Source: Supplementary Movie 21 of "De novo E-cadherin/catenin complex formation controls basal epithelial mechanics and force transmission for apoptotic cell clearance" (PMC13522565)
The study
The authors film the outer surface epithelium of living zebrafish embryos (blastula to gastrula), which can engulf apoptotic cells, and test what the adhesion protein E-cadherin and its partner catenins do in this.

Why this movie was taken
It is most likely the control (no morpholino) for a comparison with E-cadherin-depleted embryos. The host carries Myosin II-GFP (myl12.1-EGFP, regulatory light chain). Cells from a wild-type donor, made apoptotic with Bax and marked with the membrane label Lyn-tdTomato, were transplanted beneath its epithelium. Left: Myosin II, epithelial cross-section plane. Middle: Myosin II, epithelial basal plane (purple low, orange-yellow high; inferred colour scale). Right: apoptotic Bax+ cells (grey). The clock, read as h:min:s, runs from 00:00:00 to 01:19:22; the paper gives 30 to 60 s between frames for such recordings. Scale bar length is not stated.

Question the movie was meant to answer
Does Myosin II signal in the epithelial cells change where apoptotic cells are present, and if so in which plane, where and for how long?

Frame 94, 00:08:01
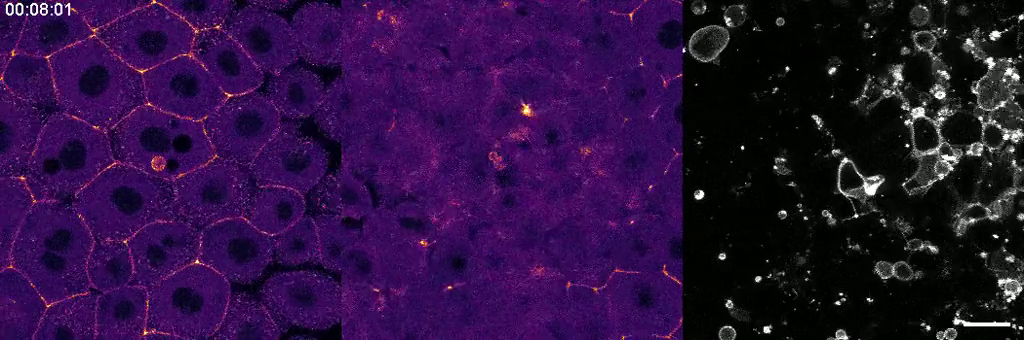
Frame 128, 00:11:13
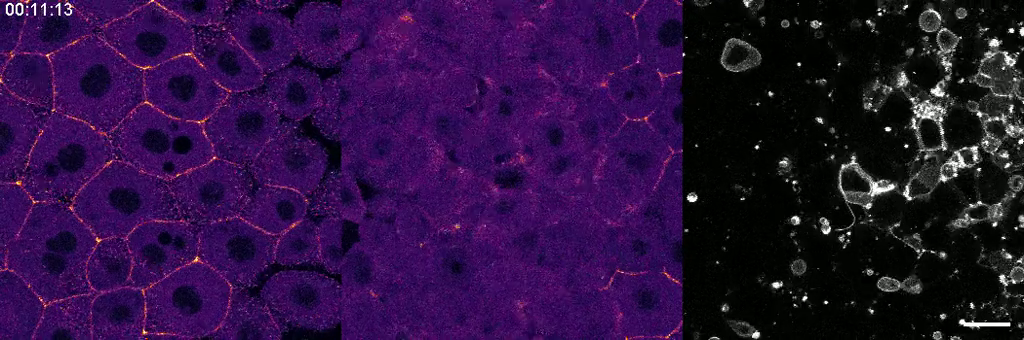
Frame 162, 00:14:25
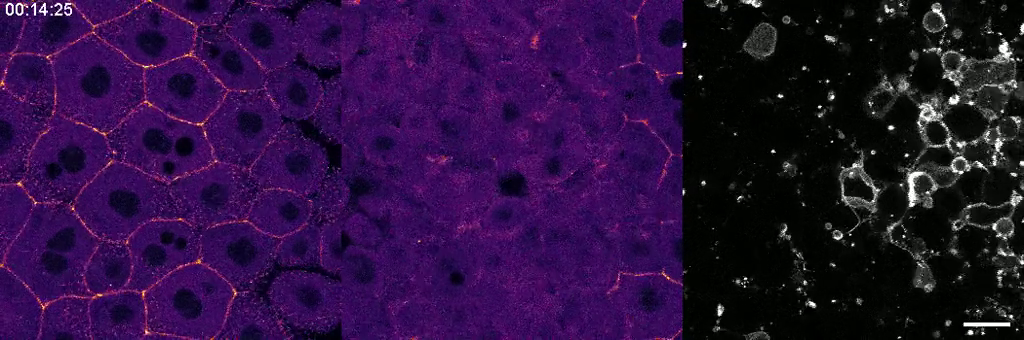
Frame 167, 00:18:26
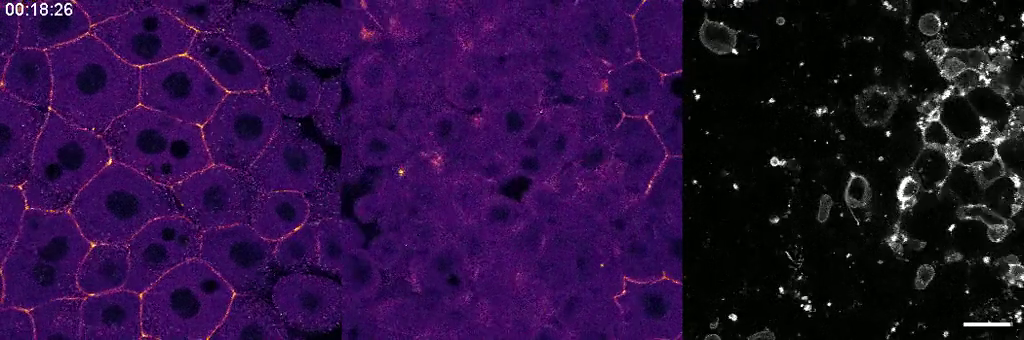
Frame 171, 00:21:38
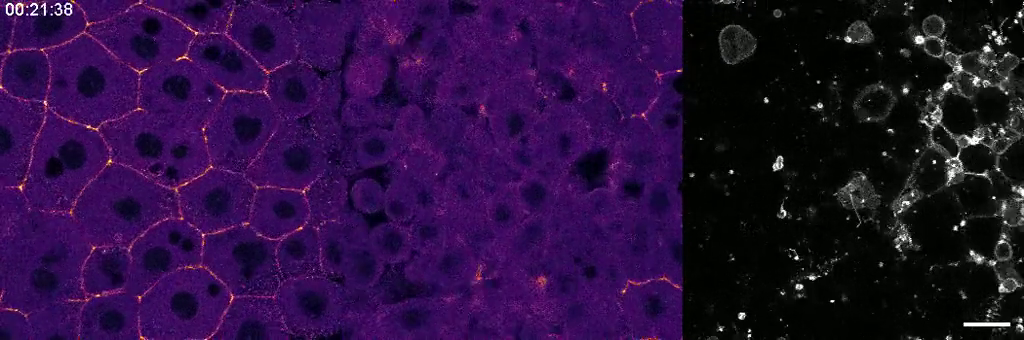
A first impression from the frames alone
Myosin II rings rebuild repeatedly at one site in one epithelial cell, at two depths. Seen: a Myosin II ring, shell or crescent forms beside the nucleus around 00:08:01-00:09:37, 00:15:14-00:16:50, 00:21:38-00:24:51 and 00:40:53-00:47:18, always at about the same place. In the first two episodes the basal plane also shows signal there, and at 00:09:37 the basal contour is wider and more irregular than the ring in the cell body. In the last episode the crescent caps a compartment that had already been present for minutes without a coat. Known: actin coats can flash repeatedly around phagosomes in macrophages (PMC2920849). Inference: the site could be a long-lived funnel-shaped invagination that contracts repeatedly (failed cups or nibbling), or a phagosome that is re-coated with Myosin. Either would make Myosin II more than a one-time cup closer in this epithelium.

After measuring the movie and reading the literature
Myosin coats flash repeatedly at one uptake site
In a zebrafish embryo's surface cells, which swallow dying cells, a contractile myosin coat formed and vanished several times at nearly the same spot, minutes apart, and in another embryo an actin coat did the same around one dying-cell body.

Surface epithelial cells of the early zebrafish embryo swallow dying cells. The paper describes Myosin II as rising at the engulfing cup until closure and then leaving. The first reader saw coats return to one spot in one cell. No movie here can test whether that spot is open or sealed, so the mechanism is untested.

The repetition itself is real. Beside one nucleus, coats appear at about 8-10, 15-17, 22-25 and 36-47 min and vanish between. The first three are 3.5-5 um rings within about one ring diameter of each other. A dark compartment is already visible before episodes 3 and 4, and faintly before 1. A second cell forms three rings over its nucleus about 6 min apart, and a third site pulses. All three sites are in one embryo and were found by eye.

Is it one object? Labelled target material lies at the spot in episode 1, one speck in episode 2, none above surround in episode 3. So the first two could be separate uptakes; the third is harder to explain that way, though the grey panel may be at another depth.

Movie 8 labels actin only in epithelium and shows the targets. One red body, tracked for 41 frames, carries four separated actin coats: about 10-24 min (fluctuating), 31, 37-40 and 47 min. Bright pixels fall to nearly zero between them and to zero in all nine frames afterwards. The body bends under each coat and ends round and bare. A second body looks re-coated, by eye only; I withdraw its earlier numbers.

Other results limit the claim. In Movie 7, about four labelled phagosomes in one cell were never seen re-coated (0 of about 4), and two resident compartments beside site 1 stayed bare. Movie 20 shows one coat of about 2 min. Finished phagosomes therefore do not routinely flash. Repeated attempts on an unfinished target fit best (about 45%), re-coating of a sealed phagosome less well (15%), and successive separate uptakes remain possible (about 33%).

The source passages and word searches do not report repetition. Supplementary Fig. 6D contains one unmarked ring, and Fig. 2G marks actin structures at single times. Repeated actin flashes on phagosomes are known in macrophages (PMC2920849), so this is a new case of a known kind: Myosin II at the site, apoptotic cargo, living embryonic epithelium.

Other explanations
1. Successive separate uptakes at one busy spot (about 33%). For: labelled material at episode 1 and one speck at episode 2; new dim compartments after episodes 2 and 3; Movie 20 shows one coat of about 2 min per uptake. Against: compartments already there before episodes 3 and 4; no label at episode 3 (weak, as the grey panel may be at another depth); the tracked Movie 8 body.
2. One steady ring drifting through focus (below 4%). Against: nucleus, borders and a resident compartment remain in view while both planes lack a ring; forms differ (shell, double ring, crescent).
3. Blebs or cortex of host deep cells in the ubiquitous Myosin II line (below 4%). For: interior not dark in episodes 1-2. Against: dark lumen in episode 3; epithelium-only actin line shows coats too.
4. Coat expelling phagosome content: included in re-coating; disappearance after episodes 1 and 4 may just be loss from the plane.

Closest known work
PMC2920849 (opened at passages): repeated actin flashes or cages on Cryptococcus phagosomes in cultured macrophages, median three per 18 h, rare on latex beads. Same: coat repeatedly assembles and vanishes on one object. Different: sealed pathogen phagosome, actin only, culture. It cites Yam and Theriot 2004 (repeated actin cycles on epithelial cell phagosomes, Listeria) and Liebl and Griffiths 2009 (latex beads); I searched for the former and did not find it, so neither was opened.
PMC4359923 (abstract opening only): Myosin II contracts actin coats on fused secretory vesicles; different process.
PMC13522565 (source, opened in parts): single transient Myosin II enrichment per uptake.
Left as new: repeated Myosin II coats at an uptake site, with apoptotic cargo, in a living embryonic epithelium. Five literature-directed searches gave no such report.

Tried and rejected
Withdrawn: the annulus values for the second Movie 8 body were taken off the body, and its new track drifted to neighbouring cells, so its re-coating at 42.9 min rests on images only. The first body's first track failed and the rerun crashed; the corrected track replaces both and the fixed-box counts of a check. Colour-scale inversion had a large residual, so values are display brightness. The first ring detector returned title text and noise; the stricter one found episode 1 and site 2 but also arrowheads and vertices, so no event rate is given. Movie 7 was judged by eye at about 100 s spacing, so flashes shorter than that could be missed.

